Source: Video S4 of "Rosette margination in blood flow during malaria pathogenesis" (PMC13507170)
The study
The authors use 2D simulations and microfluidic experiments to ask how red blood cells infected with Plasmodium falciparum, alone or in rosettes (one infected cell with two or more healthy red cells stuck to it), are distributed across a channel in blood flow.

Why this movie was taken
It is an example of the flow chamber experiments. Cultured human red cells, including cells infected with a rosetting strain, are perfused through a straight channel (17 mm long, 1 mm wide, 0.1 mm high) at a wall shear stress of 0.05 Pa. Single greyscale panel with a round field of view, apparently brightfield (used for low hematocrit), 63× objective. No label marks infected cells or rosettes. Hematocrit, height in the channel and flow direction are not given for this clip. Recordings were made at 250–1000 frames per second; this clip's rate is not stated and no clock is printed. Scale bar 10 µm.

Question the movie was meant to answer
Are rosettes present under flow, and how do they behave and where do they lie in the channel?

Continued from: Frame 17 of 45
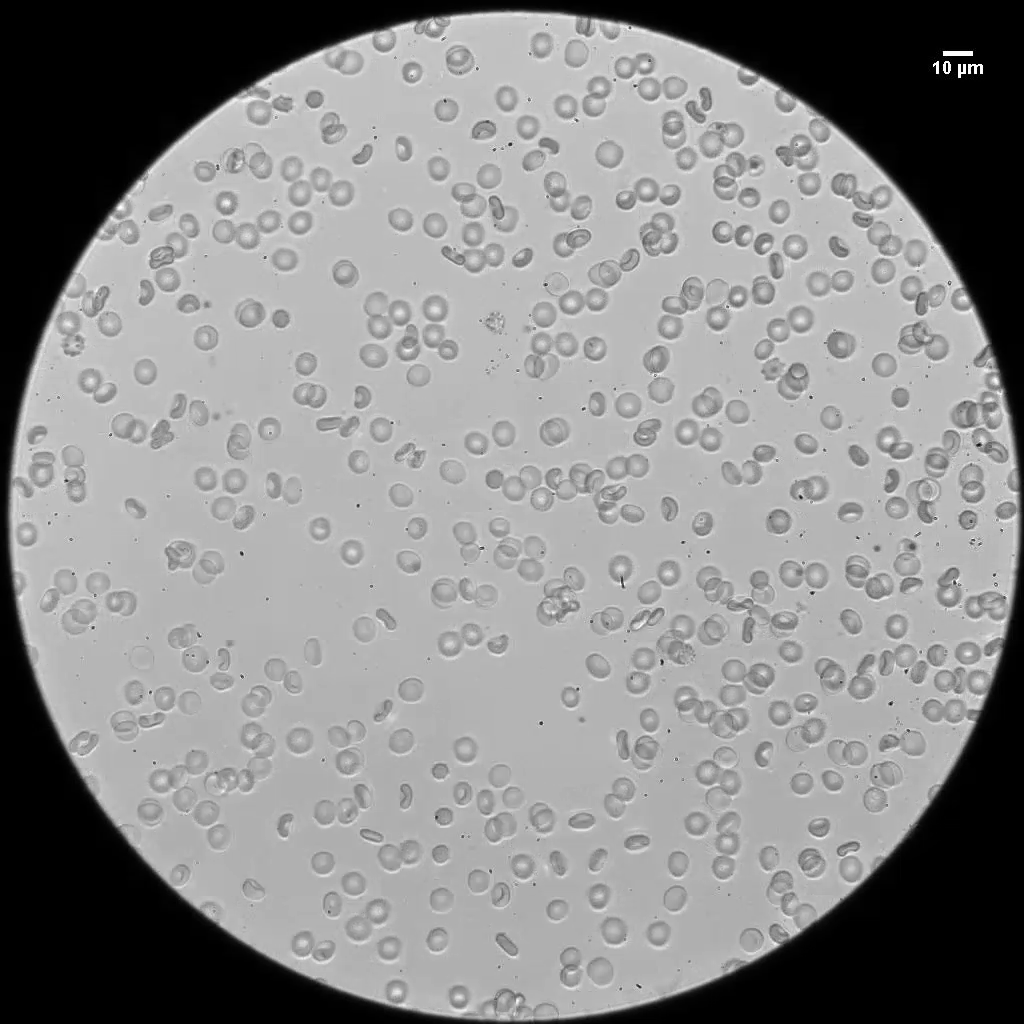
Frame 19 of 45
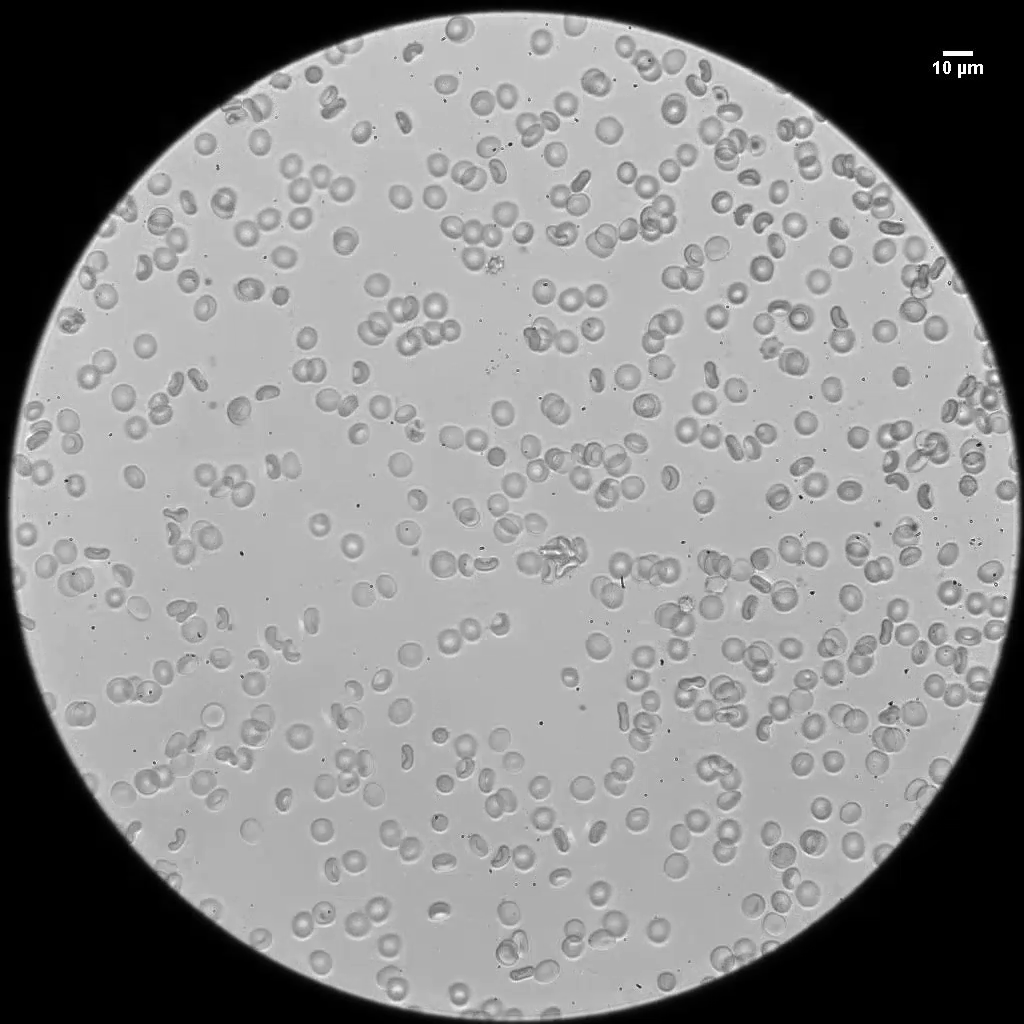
The compact rosette candidate stays together under shear, but its form changes sharply. As it advances about 16 µm, its tight tangle opens into several folded, mostly edge-on cells arranged like spokes around a shared core. Flexible red cells held at a common contact would probably look like this when flow turns the cluster, so this is the best view yet of a rosette-like layout, although no infected centre can be identified. The face-on disc now touching its flank has moved only about 2 µm; the cluster has drawn level with it and has not captured it.

At the upper left edge, the smaller candidate reaches the limit of the field after another 16 µm or so, its granular cell still flanked by two edge-on discs. The trio has kept together for about 160 µm since frame 2, so it is a strong rosette candidate, with a probable parasite in the granular cell.

In the right half, the small dense cell leaves the discs it had run onto and, after about 17 µm, lies over another disc that scarcely moves. Its earlier clump was therefore only a crossing of flow layers. Toward the left edge, a crumpled group loosens into two bent cells beside slower discs, which weakens the case for firm bonds there.

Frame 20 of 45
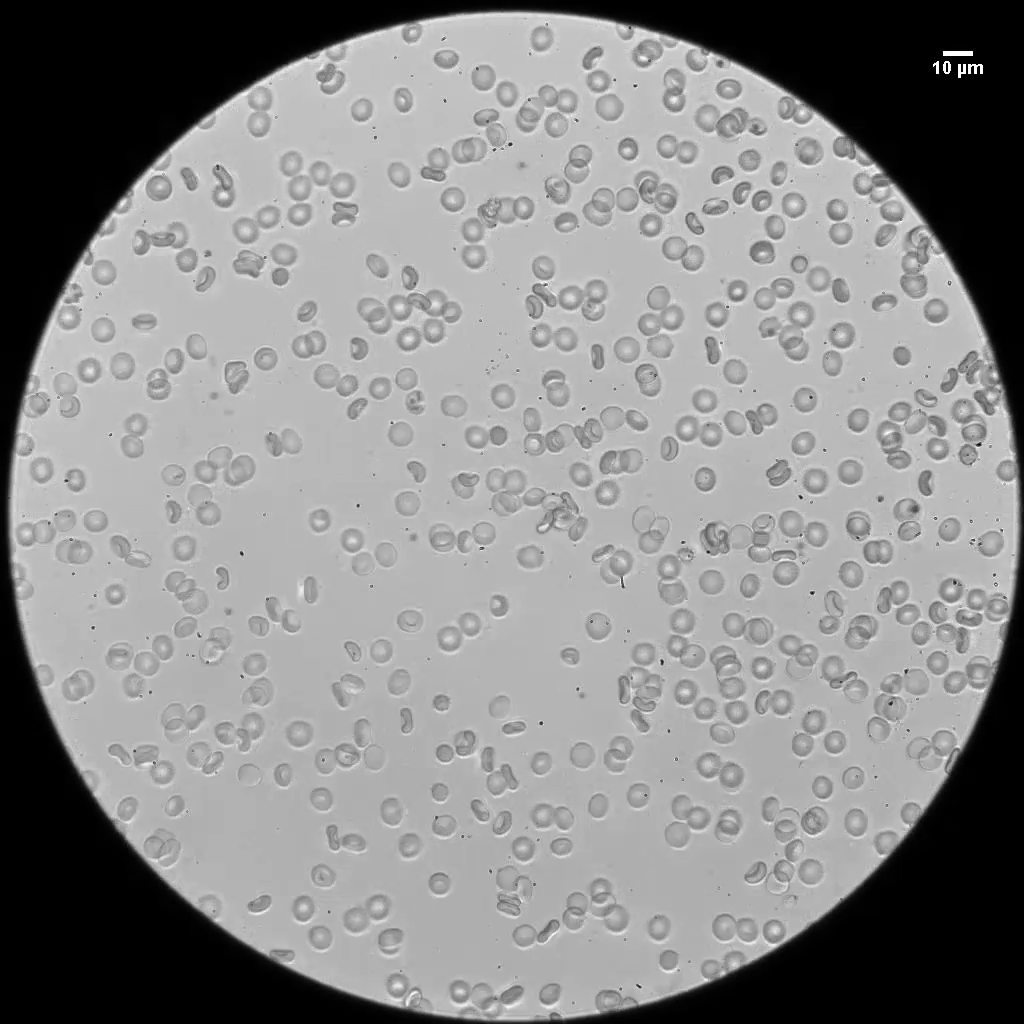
The compact rosette candidate stays bound while shear swings its outer cells around the core. It advances about 13 µm, and the spoke-like layout of the last frame becomes several folded cells splayed around a dense centre, with small gaps between them. These flexible cells are probably held at a shared contact. The face-on disc that touched the cluster's flank moves only 1–2 µm and is left behind, confirming that it was not captured.

Single cells show what unbound contact looks like. In the right half, the small dense cell leaves the disc beneath it and travels about 17 µm while that disc stays almost still. Above the field centre, a crenated cell covers a similar distance and runs onto two slower discs. The cluster is therefore slower than the fastest single cells, probably because it spans or lies in slower layers, but its height is unknown.

To the right of the cluster, overlapping cells now look like a tight, folded clump. One view cannot separate adhesion from turning in projection.

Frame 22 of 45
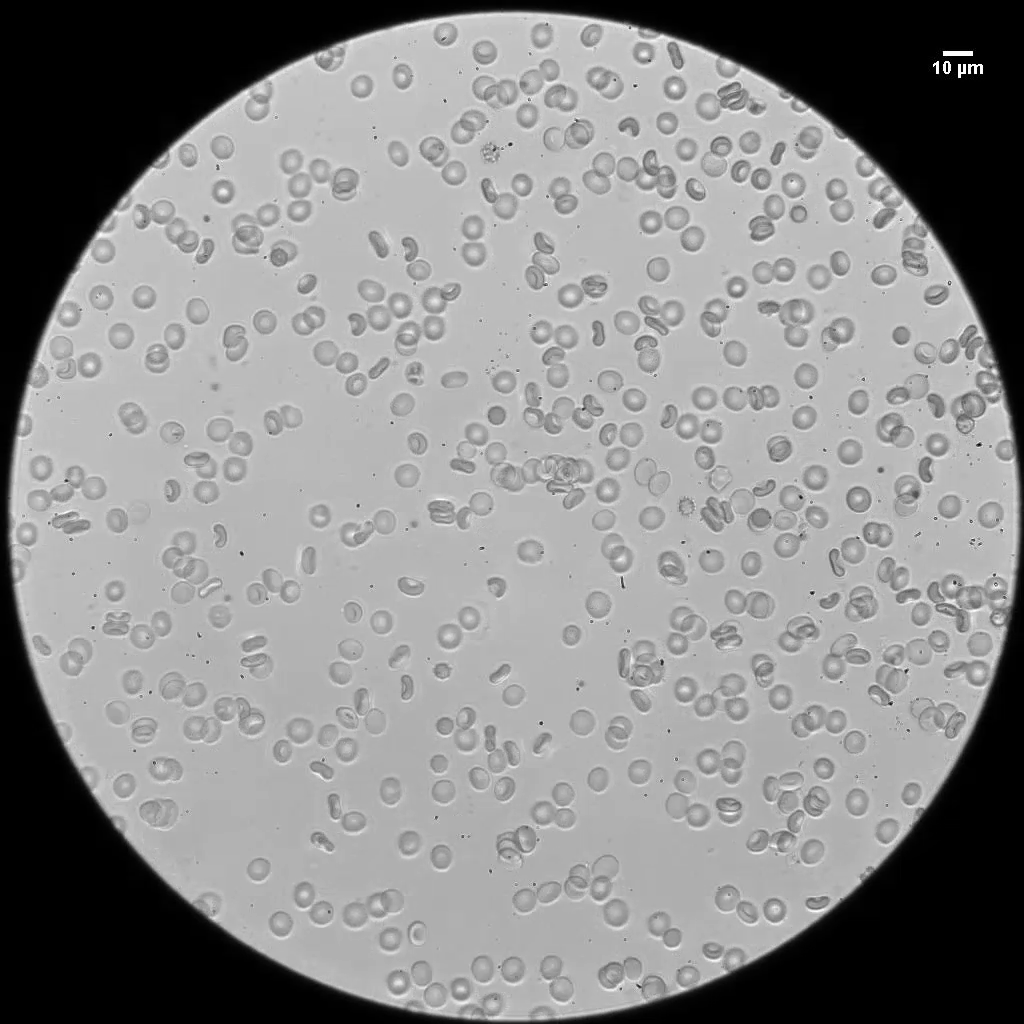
The compact rosette candidate keeps its core together under shear, moving about 14 µm as its splayed cells fold back into a tighter tangle. It has run into slower discs ahead of it, so the row now flanking the core is probably overlap, and its true membership is harder to count. One elongated cell at its trailing side advances only about 10 µm and may be slipping behind or swinging around the core.

The tight folded clump to its right now looks more like chance overlap. A pale, angular cell pulls out ahead by about 20 µm, leaving three edge-on cells flank to flank that move only about 8 µm. Those three may be loosely stacked or merely aligned by shear.

The crenated cell above centre also clears the discs it had overlapped, travelling about 20 µm while one of them scarcely moves. Beside the stack, a small spiky echinocyte advances about 16 µm, turning so that its spicules show clearly, without being captured.

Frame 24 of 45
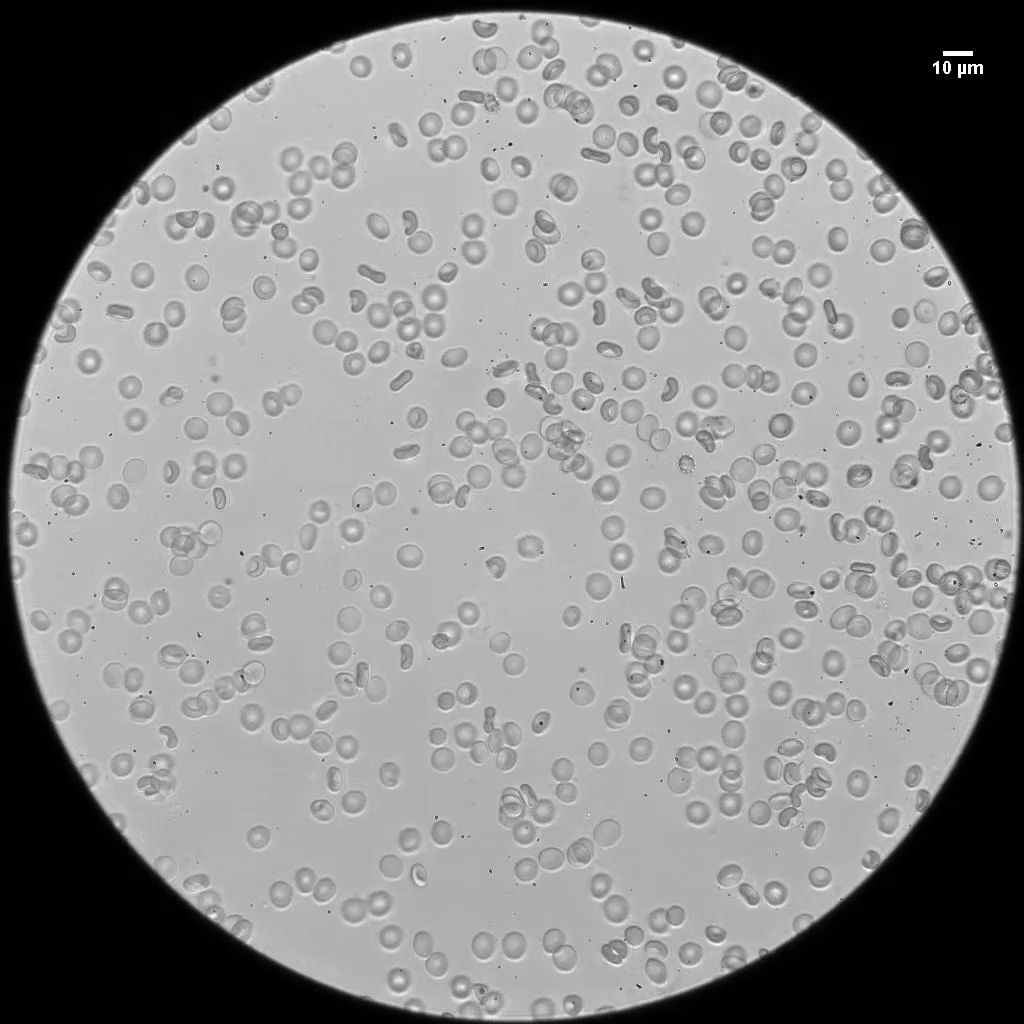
The compact rosette candidate keeps its core under shear while the flow strips away neighbours that were never bound. The dense tangle advances about 11 µm, but two discs in the row beside it cover only about 8 µm and another barely moves, ending at its trailing edge. Most of that row was therefore overlap. The elongated trailing cell seems to stay close to the core, so slipping off now looks less likely.

Near the right edge, a stack of edge-on cells swings as a unit into overlapping, more face-on discs as it moves about 7 µm. Turning together supports loose rouleau-like packing, though shared shear could also align them. The flank-to-flank trio right of the rosette candidate likewise opens to show faces but stays grouped.

In the upper right, a small dense cell travels about 16 µm onto a slower disc, forming a ring within its outline. Such crossings can mimic an intracellular parasite, so single views cannot identify infected cells here.

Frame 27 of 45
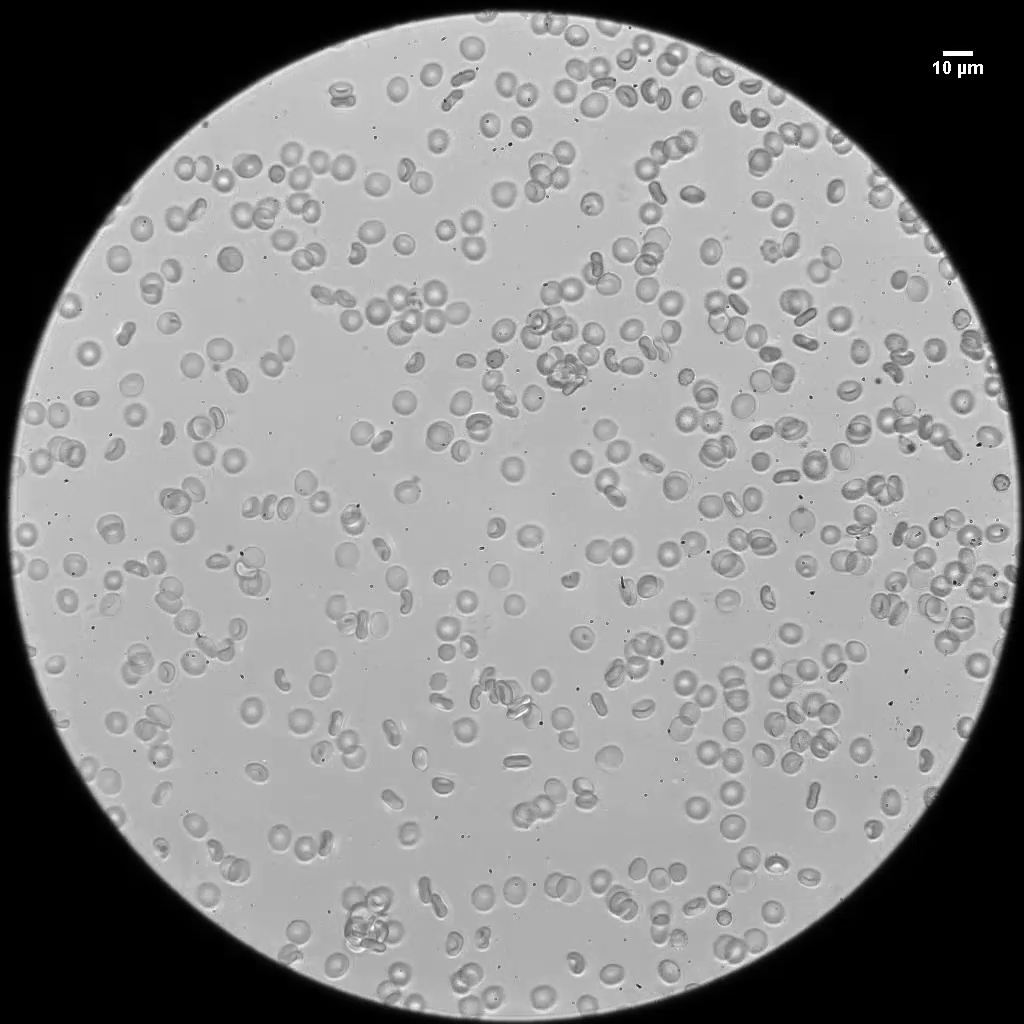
The compact rosette candidate, now above the field centre, still holds together as shear turns it. Its tangle stretches out during the advance of about 24 µm, then gathers into folded cells splayed around a dense core. This repeated change of form without scattering suggests flexible red cells held at a shared contact, although the core is still not shown to be infected.

A second large rosette candidate has entered near the lower edge, left of centre. Several folded cells pack tightly around a centre with small gaps, and the cluster advances about 17 µm intact after appearing. It seems faster than the first large candidate, so it probably rides a faster layer; one short track cannot prove adhesion.

Free cells provide the contrast. The small spiky echinocyte covers about 29 µm, crossing a disc that barely moves and leaving it behind. In the upper right, the small dense cell also clears the disc it overlapped, confirming that the ring I described was a crossing, not an intracellular parasite.

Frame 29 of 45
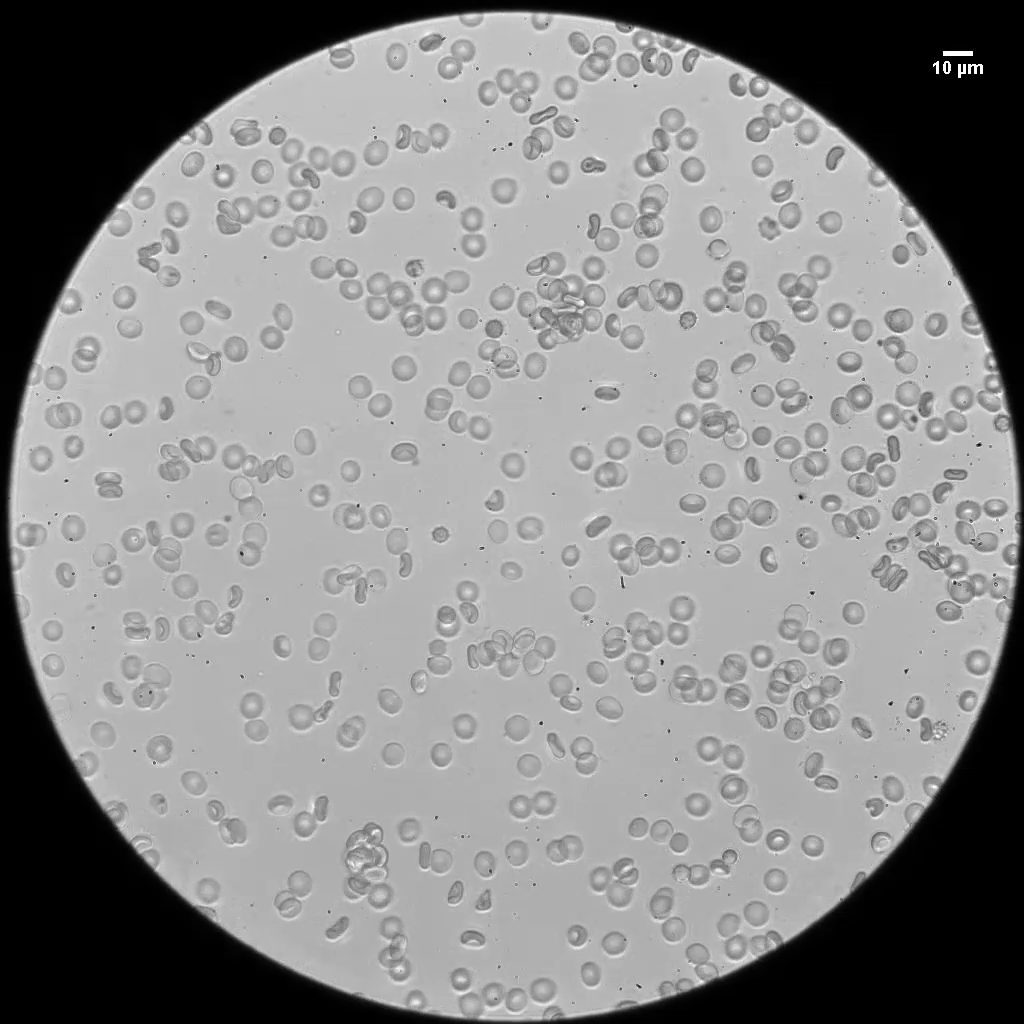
The flow exposes the true core of the second rosette candidate by driving it past slower neighbours. This cluster, near the lower edge, advances about 23 µm as one unit, drawing out along the flow into a compact column of folded cells. Several face-on discs at its margin scarcely move and now trail it or lie beside it, so some cells I counted as members were only overlap. The remaining core kept together while changing shape, which favours shared bonds, though infection is unconfirmed.

The first candidate moves about 18 µm over a patch of slow discs. Its folded cells spread apart within that crowd, so whether any has detached cannot be read.

Near the field centre, a row of bent, edge-on cells advances about 15 µm and turns to show overlapping faces without scattering. Loose stacking or common rotation in shear could explain it.

Most of the travel occurs early, for creeping discs, single cells and clusters alike. Here and earlier, steps between frames fall near one, two or three equal lengths, so frames are unevenly spaced in time; cells are not being caught by adhesion.

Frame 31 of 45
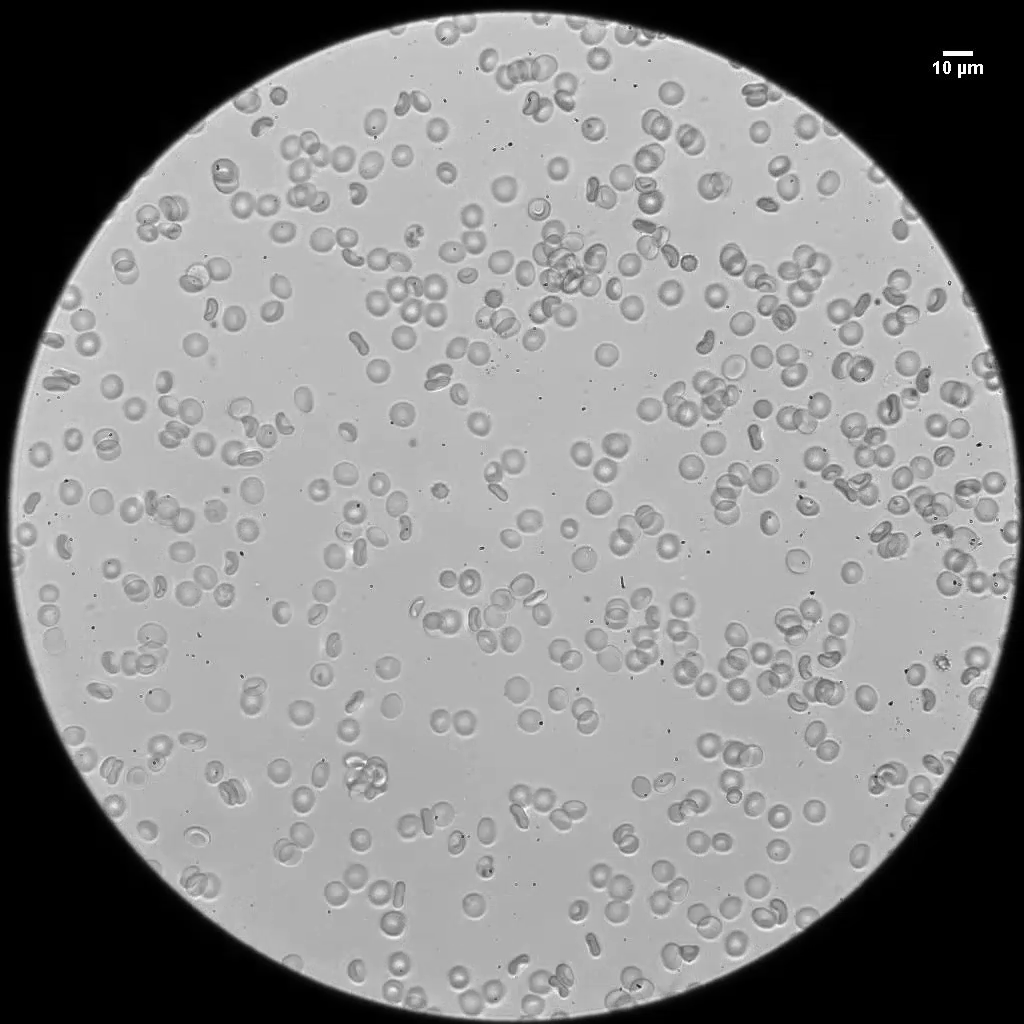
Shear turns the second rosette candidate, left of centre in the lower field, without scattering it. Over about 27 µm, its drawn-out column gathers into a rounded knot of folded cells around a shared centre. A face-on disc that had touched its trailing side barely moves and is now far behind. Because the cluster outruns its neighbours and keeps its core, adhesive bonds are now more likely, but no infected cell can be identified.

The row of bent cells near the field centre behaves differently. It advances about 14 µm and opens into a loose arc with gaps between its members, which weakens the stacking interpretation in my last note. The first candidate moves roughly 14 µm, still tangled with slow discs, so its membership remains unreadable.

In the upper right, a crenated cell swings from face-on to nearly edge-on, while a pale one catches up with a slower disc and overlaps it. Most travel now comes late in the interval, for clusters and single cells alike, again because the frames are unevenly spaced in time.

